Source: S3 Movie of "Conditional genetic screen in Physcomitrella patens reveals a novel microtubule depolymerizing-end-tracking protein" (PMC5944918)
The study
The authors screen the moss Physcomitrella patens for temperature-sensitive growth mutants, identify the gene altered in one of them (CLoG1, previously uncharacterized), and study where its protein is found in living cells and what it does.

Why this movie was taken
It is part of the live localization work, looking at individual microtubules in the cell cortex. It shows a caulonemal cell (a filament cell; the text says subapical cells were used for this analysis) from a stable line made in the wild-type background. Green is CLoG1 fused at its C-terminus to mEGFP, expressed from a constitutive promoter; red is mCherry-alpha-tubulin, which labels microtubules. Single panel, two-colour overlay, high-resolution laser scanning confocal. Both channels were background subtracted and contrast enhanced; red was also sharpened and smoothed. The printed clock runs from 00:00 to 14:33 min:sec, about 2.6 s per distinct image (calculated from the clock and frame count). Scale bar 5 µm.

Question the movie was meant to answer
Where is CLoG1 relative to individual cortical microtubules, and how does its distribution relate to what those microtubules do over time?

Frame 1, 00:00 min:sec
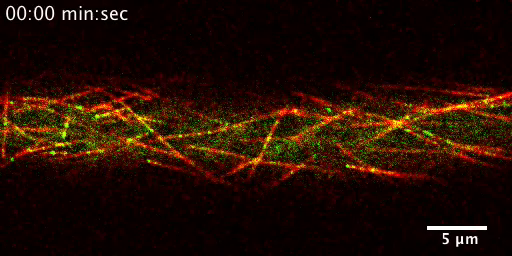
The cell is holding a sparse, crisscrossing array of microtubules against the plasma membrane of a caulonemal filament, thin enough that single polymers and their ends can be followed. mCherry-tubulin marks these tracks, mostly running along or obliquely to the cell axis. In plant cells generally, such microtubules form mainly from gamma-tubulin complexes, often on the side of existing microtubules. Their plus ends grow and abruptly shrink, while minus ends are quieter or slowly lose subunits. The movie asks whether CLoG1 binds the lattice, follows a growing or shrinking end, or marks sites of birth or crossover.

At this moment CLoG1-mEGFP is unevenly distributed. Part of it is a diffuse haze between microtubules, probably a soluble cytoplasmic pool, perhaps enlarged by constitutive expression. The rest decorates microtubules weakly and patchily and concentrates in bright spots. One microtubule near the cell's edge carries a strong CLoG1 spot at its visible end, with weaker signal along the adjoining lattice. Other spots lie along filaments or seem to lack one, which could mean very short or out-of-focus polymers. Signal at crossovers may simply be two microtubules adding up. A single frame cannot reveal polarity, so whether that end is plus or minus, growing or shrinking, must come from its later behaviour.

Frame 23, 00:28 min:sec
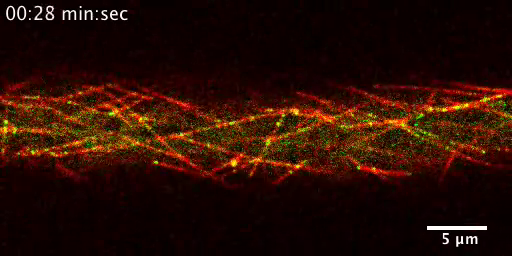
The array is turning over within seconds, and CLoG1 behaves differently at growing and shrinking polymers. The microtubule whose end carried the strong CLoG1 spot shortens there by nearly 1 µm in 28 s, slowly and steadily (about 2 µm/min), and the spot moves inward with it; a second spot-tipped microtubule, farther along the same edge, does the same at about 1 µm/min. That pace suits a minus end losing subunits; in flowering-plant arrays minus ends mostly pause or depolymerize (PMC10980340), though polarity is not proven here. A microtubule at the upper cell edge lengthens by 3–4 µm, as a plus end would, with no comparable CLoG1 cap.

The steep mid-cell microtubule loses most tubulin from its upper half within about 10 s, yet a row of CLoG1 dots still marks its path. CLoG1 may linger where lattice disassembles, perhaps held by membrane, tubulin remnants or an undetectably dim polymer. This offers another explanation for the filament-less spots noted earlier. A focus rich in both CLoG1 and tubulin also appears and persists, possibly a nucleation site or local overlap.

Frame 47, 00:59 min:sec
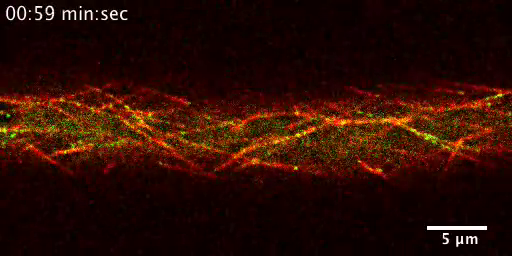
The lower-edge microtubule that was shrinking slowly from one end now shrinks from both, and CLoG1 marks each. Its first end keeps retreating at about 2 µm/min under its spot, while from about 00:25 the opposite end loses roughly 2 µm at about 5 µm/min with a fainter CLoG1 spot, so that only a short piece remains at 00:59. One slow and one fast end suit a minus and a plus end, so CLoG1 probably recognizes shrinkage rather than polarity. To the left, another CLoG1 spot stays on an end that retreats by under 1 µm while a crossing microtubule disappears.

The steep mid-cell track keeps its CLoG1 dots, shows near-continuous CLoG1 with faint tubulin at 00:44, then shrinks to a short CLoG1-rich piece by 00:49, a lone spot by 00:54 and nothing by 00:59. CLoG1 may therefore outlast visible tubulin by only a few seconds.

The CLoG1–tubulin focus disperses by about 00:39, weakening the idea of a lasting nucleation site. Nearby, an oblique microtubule lengthens within seconds without a CLoG1 cap and meets another, probably forming an overlap that CLoG1 decorates patchily. To the right, CLoG1 strengthens along an existing oblique microtubule, so it also binds lattice.

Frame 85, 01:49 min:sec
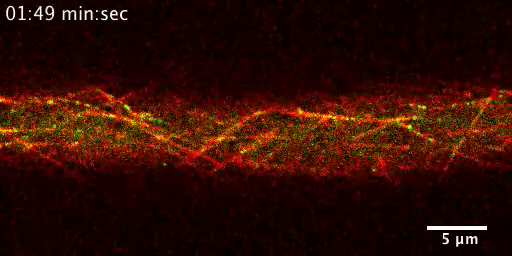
Three microtubules that carried CLoG1 disassemble while CLoG1-poorer polymers grow. The clearest is the coated oblique one at mid-cell: from about 01:23 a CLoG1 spot rides its lower end as it retreats some 4 µm at roughly 10 µm/min. The oblique one on the right keeps CLoG1 along its length until about 01:23, then loses roughly 2–3 µm within about 10 s; a bright spot moves inward at a similar pace from 01:36, although a faint stretch with CLoG1 dots still lies beyond it at 01:49. That speed suits catastrophe at a plus end, so CLoG1 is not confined to slowly retreating ends. It may bind depolymerizing ends or be gathered up by them.

On the left, a near-horizontal microtubule is CLoG1-rich at 01:23 and almost gone by 01:33. Lattice enrichment may therefore precede loss, but cannot show that CLoG1 causes it. Along the fading upper-right track, CLoG1 dots outlast most visible tubulin, again possibly on dim polymer. Meanwhile, a steep microtubule grows several micrometres to the upper edge by about 01:33, without a persistent CLoG1 cap.

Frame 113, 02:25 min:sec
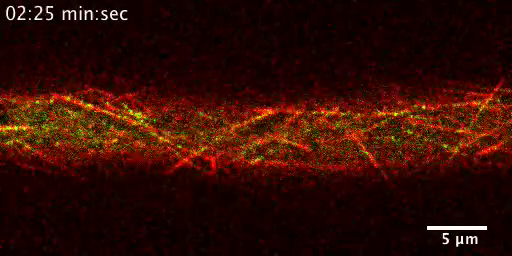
The horizontal track along the upper half of the cell is the most heavily CLoG1-coated polymer in view, and it stays essentially intact. CLoG1 covers it almost continuously from 01:54 to 02:07 and becomes only slightly patchier later. Its tubulin signal falls by about a quarter by 02:15 but still runs nearly unbroken at 02:25, so one member of a bundle may have been lost, or focus shifted; it has not broken up or been severed. Dense coating is thus compatible with half a minute of survival. A short polymer below fares differently: by 02:15 its tubulin is faint beside bright CLoG1 dots, which then dwindle.

Meanwhile, two microtubules grow by roughly 2 µm at plus-end-like rates of about 5 µm/min. One extends inward from the lower edge, the other obliquely through mid-cell; both are tubulin-rich, with no persistent CLoG1 cap. At the left edge, a short CLoG1-rich microtubule also persists throughout, so strong lattice decoration does not mean immediate disassembly. CLoG1 could mark aging or weakened lattice, promote its loss, or resist it.

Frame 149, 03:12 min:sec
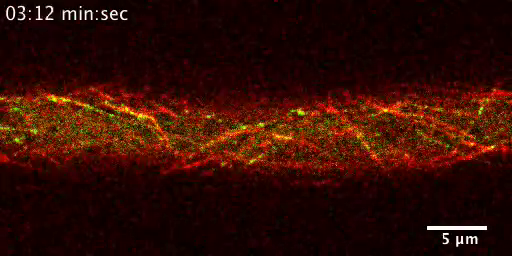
The cell now clears several CLoG1-coated polymers, strengthening the link between CLoG1 and shrinking ends or weakened lattice. CLoG1 coats the horizontal track end to end from 02:33 to 02:46 while tubulin along it starts to thin. From about 02:51 its left-hand end retreats about 3.5 µm in 21 s, near 10 µm/min, and a CLoG1 spot travels on that end throughout, as expected if shrinking ends gather CLoG1 or CLoG1 binds there directly. A gap opens farther along, and the retreat ends in a bright CLoG1 spot with little tubulin.

The short mid-cell microtubule that grew earlier, tubulin-rich then, roughly halves after 02:56, and its remnant becomes CLoG1-rich. CLoG1 dots also outlast tubulin on the steep microtubule at the upper right and on the left-edge microtubule, whose persistence was thus only a delay. Order alone cannot tell whether CLoG1 drives loss or resists it.

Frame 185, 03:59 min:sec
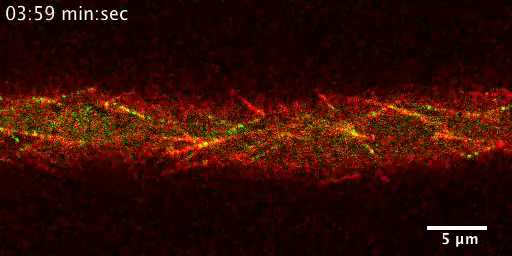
The cell is replacing old polymers with new ones, and the difference in CLoG1 holds. A microtubule grows about 3 µm obliquely from the upper cortex by 03:35, at a plus-end-like pace and without a lasting CLoG1 cap, until it meets the mid-cell oblique track. CLoG1 then becomes visible along its lattice near the junction. Between 03:51 and 03:59 almost all of it is lost, far faster than it grew, so this is most likely catastrophe. Nearly uncoated lattice can thus go from growth to loss with only brief CLoG1 accumulation.

On the oblique track, tubulin thins along the upper portion while CLoG1 streaks remain. A CLoG1-poor microtubule from the upper edge reaches that portion by 03:51 and stalls, perhaps sterically blocked. Near the lower-right edge, a microtubule retreats with CLoG1 spots at its end. CLoG1 binding to weakened lattice or gathering at shrinking ends both still fit; cause remains untested.

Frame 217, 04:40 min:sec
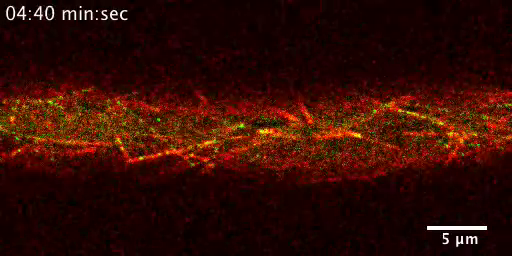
The microtubule that had stalled against the oblique track now shrinks, showing one polymer's whole cycle. It was nearly free of CLoG1 while growing; from about 04:02 its stalled end retreats about 2 µm at roughly 5 µm/min with a CLoG1 spot riding on it, until only the spot is left near the upper edge by 04:20. A similar young microtubule to its right gains CLoG1 near its inner end and is lost by 04:17. CLoG1 therefore reaches an end after growth stops and travels with it as it shrinks.

Elsewhere the cell builds CLoG1-poor polymer. In the left half, a horizontal microtubule extends about 2.5–3 µm between 04:14 and 04:40, roughly 6 µm/min. A short microtubule appears near the lower edge at 04:04 and lengthens inward, either newly nucleated or entering the focal plane, and the mid-cell oblique track extends until their ends meet. None has a lasting CLoG1 cap, but CLoG1 is clear along the oblique lattice and appears on the short microtubule by 04:40.

The CLoG1-rich microtubule at the upper left breaks up by 04:14 and is mostly gone by 04:20; a steeper CLoG1-rich line seen nearby at 04:25 then fades.

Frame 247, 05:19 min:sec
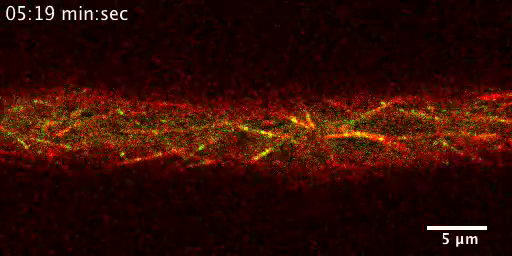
The cell is now dismantling several of the microtubules that grew earlier, and CLoG1 concentrates on what remains. The mid-cell oblique track keeps CLoG1 along its tubulin-poor upper portion until 04:53, then loses about 4 µm of it by 05:01. That speed suits catastrophe, and a CLoG1 spot lingers near the break point through 05:19 while the lower portion survives with little CLoG1. The short microtubule it met shrinks to a CLoG1 spot, and two others nearby become short, CLoG1-rich pieces. Accumulation on shrinking polymer is therefore recurrent, but its order still cannot separate promoting loss from resisting it.

The horizontal microtubule at mid-right keeps a tubulin-rich, CLoG1-poor outer stretch until about 05:09, then shortens from that end as CLoG1 brightens along its remaining lattice. Farther right, the CLoG1-coated oblique microtubule fades gradually, showing that coated lattice can persist for over 30 s.

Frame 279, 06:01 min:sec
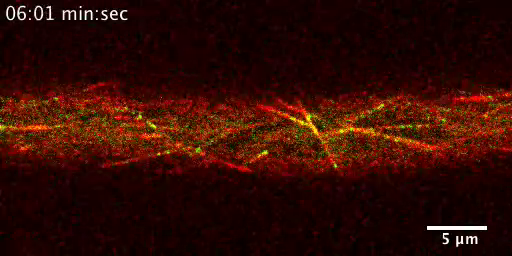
The cell is regrowing polymer from lattice already rich in CLoG1, so CLoG1 coating does not commit a microtubule to loss. The two short CLoG1-rich pieces below the upper mid-cell edge sprout tubulin-rich, CLoG1-poor extensions toward that edge, one by roughly 2–3 µm. CLoG1 stays on the older lattice where they converge. At mid-right, the microtubule that was shortening gains about 4 µm by 05:48, at a plus-end-like rate. This suggests rescue, although a new polymer bundled along it could look the same.

From the convergence, a faint microtubule reaches the lower edge by 05:40. A CLoG1 spot appears near its tip by 05:48, with faint polymer reaching slightly past it, and creeps outward by only about half a micrometre. Loss continues too: the coated microtubule left of mid-cell disappears between 05:32 and 05:40, and farther right the coated oblique microtubule shortens from its upper end at about 2 µm/min, a CLoG1 spot moving roughly 1.5 µm with it. CLoG1 therefore marks slowly shrinking ends as well as older lattice that can regrow; whether it promotes rescue remains untested.

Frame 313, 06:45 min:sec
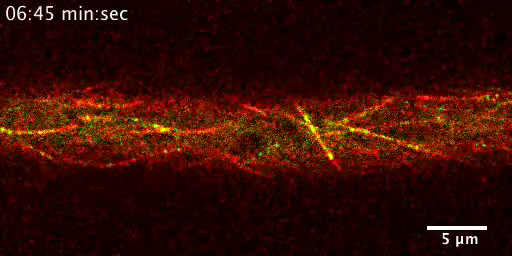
The steep mid-cell microtubule becomes one of the most CLoG1-rich polymers in view. Its faint lower half fills with tubulin by 06:09, and CLoG1 then spreads along almost its entire length by 06:24, remaining through 06:45 without collapse. From about 06:14 its lowest CLoG1 spot creeps inward at roughly 2 µm/min, yet at 06:45 a CLoG1-poor tip still projects past it. The simplest reading is two overlapping polymers, one retreating at a minus-end-like pace under CLoG1 and one with a bare, growing or paused end; maturing lattice that gains binding sites could add to the coating.

The left-hand extension toward the upper edge disappears from its older, convergence-side portion between 06:14 and 06:30, stranding a tubulin-rich, CLoG1-poor piece. Loss therefore does not always leave CLoG1-coated remnants. By contrast, on the short piece nearer the lower edge, tubulin fades by about 06:09–06:14 while CLoG1 dots linger for tens of seconds, longer than the few seconds I estimated earlier, perhaps on very dim polymer.

To the right, tubulin refills the CLoG1-dotted branch reaching the upper edge, again linking CLoG1 to sites of regrowth as well as loss.

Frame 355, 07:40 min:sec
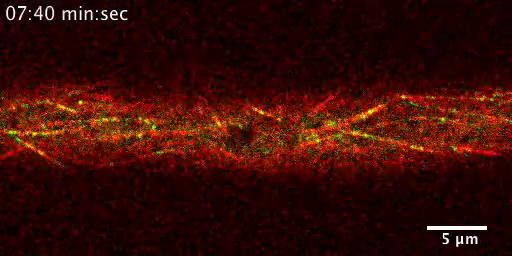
The cell dismantles the steep, heavily coated mid-cell microtubule. Its CLoG1-poor lower tip is lost by 06:56, and by 07:03 a gap separates its main body from CLoG1 spots below. The remaining roughly 3 µm piece then changes more slowly until 07:22 and is gone by 07:32, leaving a few CLoG1 dots. Dense coating therefore delayed loss at most, but the intermittent retreat fits either CLoG1 resisting shrinkage or accumulating as lattice weakens.

CLoG1 also loads onto surviving polymer. The stranded, CLoG1-poor piece near the upper edge gains CLoG1 by 07:03 and keeps it through 07:40; its outer end recedes while its inner end advances by roughly 1 µm, perhaps treadmilling. The oblique microtubule at the lower left also becomes coated. Such delayed loading fits binding to older lattice.

Meanwhile, a new tubulin-rich microtubule near the upper mid-cell edge is faint at 07:11 and about 2 µm long by 07:32, with almost no CLoG1, as with earlier young polymer.

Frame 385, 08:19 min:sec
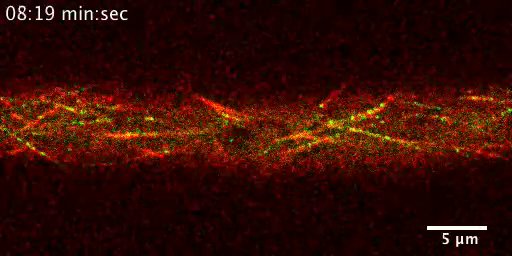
The cell removes the stranded microtubule near the upper mid-cell edge, and CLoG1 stays with its retreating end. Its inner end, which had been advancing and is therefore probably the plus end, recedes about 2–2.5 µm between 07:40 and 07:58 with a CLoG1 spot on it. Only a compact focus remains. By 08:06 its tubulin is scarcely visible, yet CLoG1 persists there through 08:14 before vanishing. CLoG1 may gather at the shrinking end or hold on to a last dim stub. The treadmilling I suggested was at most temporary.

The young branch to its right repeats the pattern: still CLoG1-poor at 07:48, it has CLoG1 near its inner end by 08:06, and that end then retreats about 1 µm with a spot.

Construction continues. A tubulin-rich microtubule or bundle enters from the upper edge by 07:58 and reaches about 4 µm, with CLoG1 mainly on its inner portion. Meanwhile, the coated oblique microtubule to the right largely survives, so coating again does not dictate immediate loss.

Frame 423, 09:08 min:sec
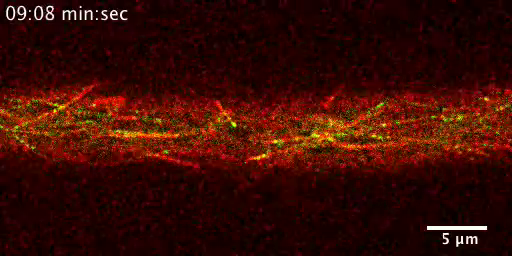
The cell extends polymer past and away from CLoG1. At the upper edge, the young branch shrinks another micrometre or so by 08:32 with CLoG1 riding its inner end, at roughly 6 µm/min. There it turns: bare tubulin then grows inward past the spot, which stays for about 10 s at the point where shrinkage stopped and fades by 08:47. CLoG1 thus travels with this end only while it shrinks, is left behind on the lattice when growth resumes, and does not prevent rescue. It could even help stop the loss, but one event cannot show that.

Near the lower left edge, a microtubule tip grows about 2.5 µm at roughly 3 µm/min, while a CLoG1 spot first beside that end stays fixed. It may sit at a stationary cortical site or an unseen short polymer.

At mid-cell, the coated track sloping down to the right loses most of its CLoG1 outline by 08:45, and a tubulin-rich, flatter track appears nearby. Another oblique microtubule reaches the lower edge before CLoG1 brightens along its lower end, again consistent with delayed lattice binding. The upper-edge bundle shortens, ending with a CLoG1-bright inner end.

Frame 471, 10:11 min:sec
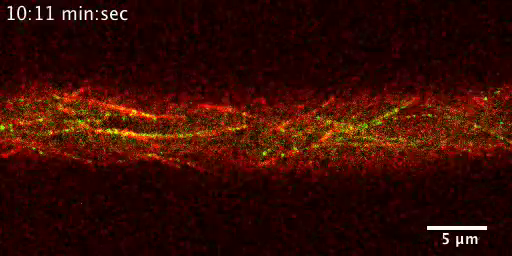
The cell clears the upper-edge bundle and fills the space with new polymer. The bundle's CLoG1-capped inner end retreats about 1 µm by 09:19, and the bundle is gone by 09:29. A CLoG1-poor microtubule then crosses the same region. By 09:50 CLoG1 has gathered near its far end, where growth has stopped; by 10:00 one spot has shifted about 1 µm inward along the microtubule while another stays near the old end until about 10:05. By 10:11 tubulin along this stretch is weaker and the outer spot is gone. CLoG1 again arrives after extension stops, and may follow a slow retreat while leaving some behind on dim polymer.

Similarly, as the coated oblique microtubule thins near the lower edge, CLoG1 dots persist along its path, one almost fixed for some 40 s, beside a steeper tubulin-rich track.

In the left half, the horizontal microtubule extends 5–6 µm, a plus-end-like pace. As growth slows after 10:00, CLoG1 coats most of it almost to the tip, suggesting that lattice binding catches up when extension pauses.

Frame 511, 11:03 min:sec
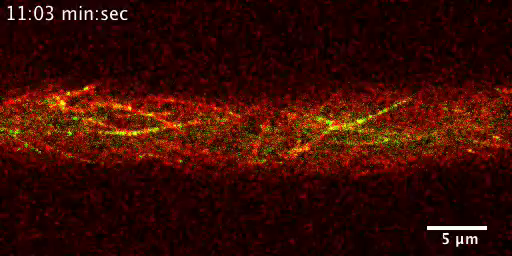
The long horizontal microtubule in the left half switches from growth to loss, so the slowdown and CLoG1 loading in my last note came just before shortening. A CLoG1 spot sits on its end as it retreats about 2 µm by 10:29, then the end recedes further, leaving a heavily coated, roughly 5 µm segment at 11:03. CLoG1 may prefer lattice that has stopped growing, or help slow its loss.

Just above it, a tubulin-rich extension lengthens by roughly 3 µm until about 10:44 without a lasting CLoG1 cap. Its outer part is lost between 10:47 and 10:55 with no clear spot, and from 10:55 a CLoG1 spot rides the end as it continues back at close to 10 µm/min. A bare polymer can therefore start to collapse without prior coating and still acquire CLoG1 at its shrinking end.

To the right, the oblique track fills with tubulin by 10:44. CLoG1 then forms a nearly continuous coat on its upper part, which persists while tubulin between it and the lower piece becomes weak and intermittent.

The near-stationary CLoG1 focus at the lower edge stays put until 10:44, favouring a fixed site or dim polymer there.

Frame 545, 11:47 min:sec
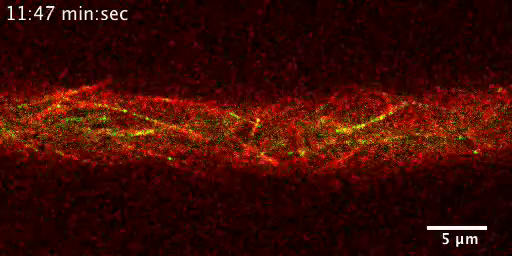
The cell loses part of its oblique track to the right of mid-cell while the CLoG1-coated part remains, so heavy coating again coexists with tens of seconds of lattice survival. Tubulin between the coated part and the lower piece is absent at 11:08–11:13, bridges the gap again at 11:16–11:18, and is mostly gone from 11:21, as if polymer regrew briefly and was lost again. CLoG1 dots outlast most tubulin in the lower piece, but the upper part keeps its coat through 11:47, bright at its inner end.

Just below, a horizontal track becomes tubulin-rich by 11:16, where some CLoG1 already lay. CLoG1 strengthens along it by 11:31, then both signals fade, consistent with loading before lattice loss.

At the lower edge, a tubulin-rich, nearly CLoG1-free microtubule appears by 11:39, probably young polymer or one entering focus. In the left half, the coated horizontal segment dims mainly at one side, leaving a bright remnant of roughly 2–3 µm. CLoG1 could slow its loss or simply mark old lattice.

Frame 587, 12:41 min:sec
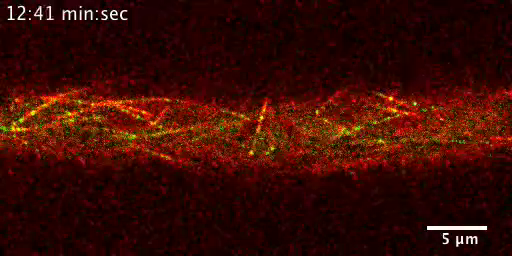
The cell repeats its cycle of building bare polymer and losing it with CLoG1 at the retreating end. At mid-cell, the oblique microtubule near the lower edge lengthens until about 12:13, with a CLoG1-poor outer tip, then loses roughly 2–3 µm by 12:23, fast enough for catastrophe. A CLoG1 spot sits where the polymer now ends, and spots remain there at 12:41. Nearer the lower-right edge, a short tubulin-rich microtubule gains a CLoG1 spot on its inner end as it shortens at 12:34, and is gone by 12:41.

The steep microtubule beside the first does the opposite. Its upper end adds about 1 µm of nearly uncoated polymer by 12:23, above older lattice that carried CLoG1. A bare microtubule at the upper edge appears and vanishes within about 30 s.

The heavily coated oblique track finally thins after 12:05, but CLoG1 dots still trace its path at 12:41, on dim lattice or residue. Its long survival fits either stabilization or simple binding to older lattice.

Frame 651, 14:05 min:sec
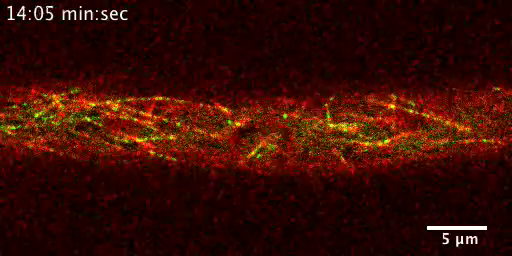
The cell again builds polymer first and coats it later, most clearly on the right. There, a microtubule sloping inward from the upper edge lengthens by roughly 2.5–3 µm between 13:10 and 13:52, a plus-end-like pace. CLoG1 dots occupy its older lattice and sometimes lie near its tip; as extension pauses by 14:05, they mark most of its length.

At mid-cell, the steep microtubule loses its lower half by 12:54, leaving CLoG1 spots. The upper remainder, or a shallower replacement, later withdraws from the upper edge with a bright CLoG1 spot on that end at 13:36. It is a short piece by 13:52 and gone by 14:05, matching earlier retreats.

Other coated lattice lasts: a short CLoG1-rich piece near the lower edge survives from about 13:10 to 14:05 while its tubulin-rich, CLoG1-poor neighbouring stretch largely disappears. A curved track farther right stays coated for about 30 s. Slower loss of coated lattice would fit stabilization, but preference for older polymer could produce the same pattern.

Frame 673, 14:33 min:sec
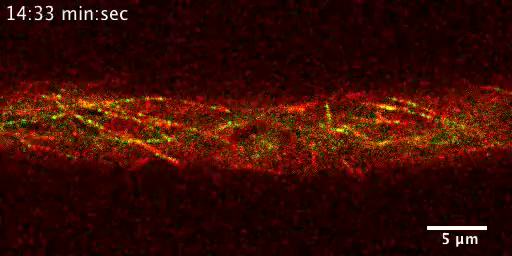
The cell ends the movie still turning over its array, with CLoG1 again strongest on older or shrinking polymer. On the right, the microtubule that had paused and gained CLoG1 loses roughly 2–3 µm from its inner end after 14:23, with a bright CLoG1 spot at that end at 14:28. Near the lower-right edge, another gains CLoG1 on its inner end by 14:18 and retreats there by under 1 µm. The short mid-cell piece that had outlived its bare neighbour also goes: tubulin fades first, and CLoG1 dots fade by 14:33.

Growth and persistence continue. In the left half, tubulin refills a CLoG1-dotted path to the lower edge by 14:33, through regrowth or a new polymer along it, while the short steep microtubule stays coated throughout.

Overall, CLoG1 binds lattice patchily, tends to load after growth, and often marks retreating ends, but does not persistently track growing ones. Whether it stabilizes, destabilizes or simply recognizes older lattice requires comparing dynamics with and without CLoG1.

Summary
The caulonemal cell keeps a sparse cortical array in constant turnover: individual microtubules grow at plus-end-like rates of about 3–9 µm/min, pause, shrink slowly (1–2 µm/min) or fast (about 5–10 µm/min), and are replaced. Almost none of the microtubules seen at 00:00 is recognizable at 14:33, yet an array is always present.

CLoG1 is spread through the cytoplasm and unevenly along lattice. Extending polymer is mostly CLoG1-poor, as in the left-half microtubule growing at 04:14–04:40. CLoG1 often loads once growth slows, as on the horizontal microtubule coated by 10:11, which then retreats with a CLoG1 spot on its end by 10:29. Spots ride both slow and fast shrinking ends, once at the two ends of one microtubule (00:25–00:59). Heavily coated lattice can persist, as in the horizontal track at 01:54–02:46 and the steep mid-cell microtubule at 06:24–06:45, gone by 07:32, or support regrowth (05:19–06:01).

Tubulin contrast is poorer later, so faint polymer may be missed, and single images can lose a microtubule that reappears in the next.

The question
The movie answers the localization question well and the functional one only partly. CLoG1 sits in patches along cortical microtubules and repeatedly travels with shortening ends (00:00–00:59, 01:23–01:47, 02:51–03:12, 07:40–08:06, 10:11–10:29, 10:55–11:10, 14:23–14:28), while growing ends carry no lasting cap (02:15–02:25, 04:14–04:40). Single ends show the switch directly: one grew bare, stalled, then shrank under a CLoG1 spot (03:30–04:20); another shrank under a spot, then regrew bare, leaving the spot where it turned (08:19–08:47). The clearest relationship is therefore with depolymerizing ends, plus lattice that is older or has stopped growing.

The association is not absolute: some polymer was lost without a clear spot (06:14–06:30, 10:47–10:55), and some spots stay fixed away from any visible end. Polarity was inferred from behaviour. Whether CLoG1 promotes loss, slows it or merely recognizes its products cannot be decided without CLoG1-deficient cells.

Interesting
1. CLoG1 loads after growth, as at 10:00–10:11 and 13:52–14:05, and marks slow and fast shrinking ends alike. It may recognize aged or curling lattice, perhaps GDP-tubulin or damage, rather than one polarity. I am fairly confident of the pattern but not its cause; bundling could mimic loading. An EB1 marker to fix polarity, and purified CLoG1 on GDP versus GMPCPP microtubules, would test this.

2. CLoG1 dots outlast visible tubulin (02:15, 06:14–06:45, 09:29–10:11), and tubulin sometimes refills their path (06:30–06:45, 14:33). Dim polymer remnants or cortical sites could seed or guide regrowth. Persistence is moderately certain; seeding is speculative. More sensitive TIRF imaging with membrane or gamma-tubulin markers, and comparing refilling against randomized positions, could separate these.

3. Densely coated segments sometimes survive while bare stretches go (11:03–11:47, 13:10–14:05), and one shrinking end was rescued where its CLoG1 spot stopped (08:32), suggesting that CLoG1 slows shrinkage. I am unsure, because counterexamples exist and older lattice might differ anyway. Shrinkage and rescue rates could be compared between coated and bare lattice, in CLoG1-depleted cells, and at native expression levels, since the constitutive promoter may exaggerate coating.

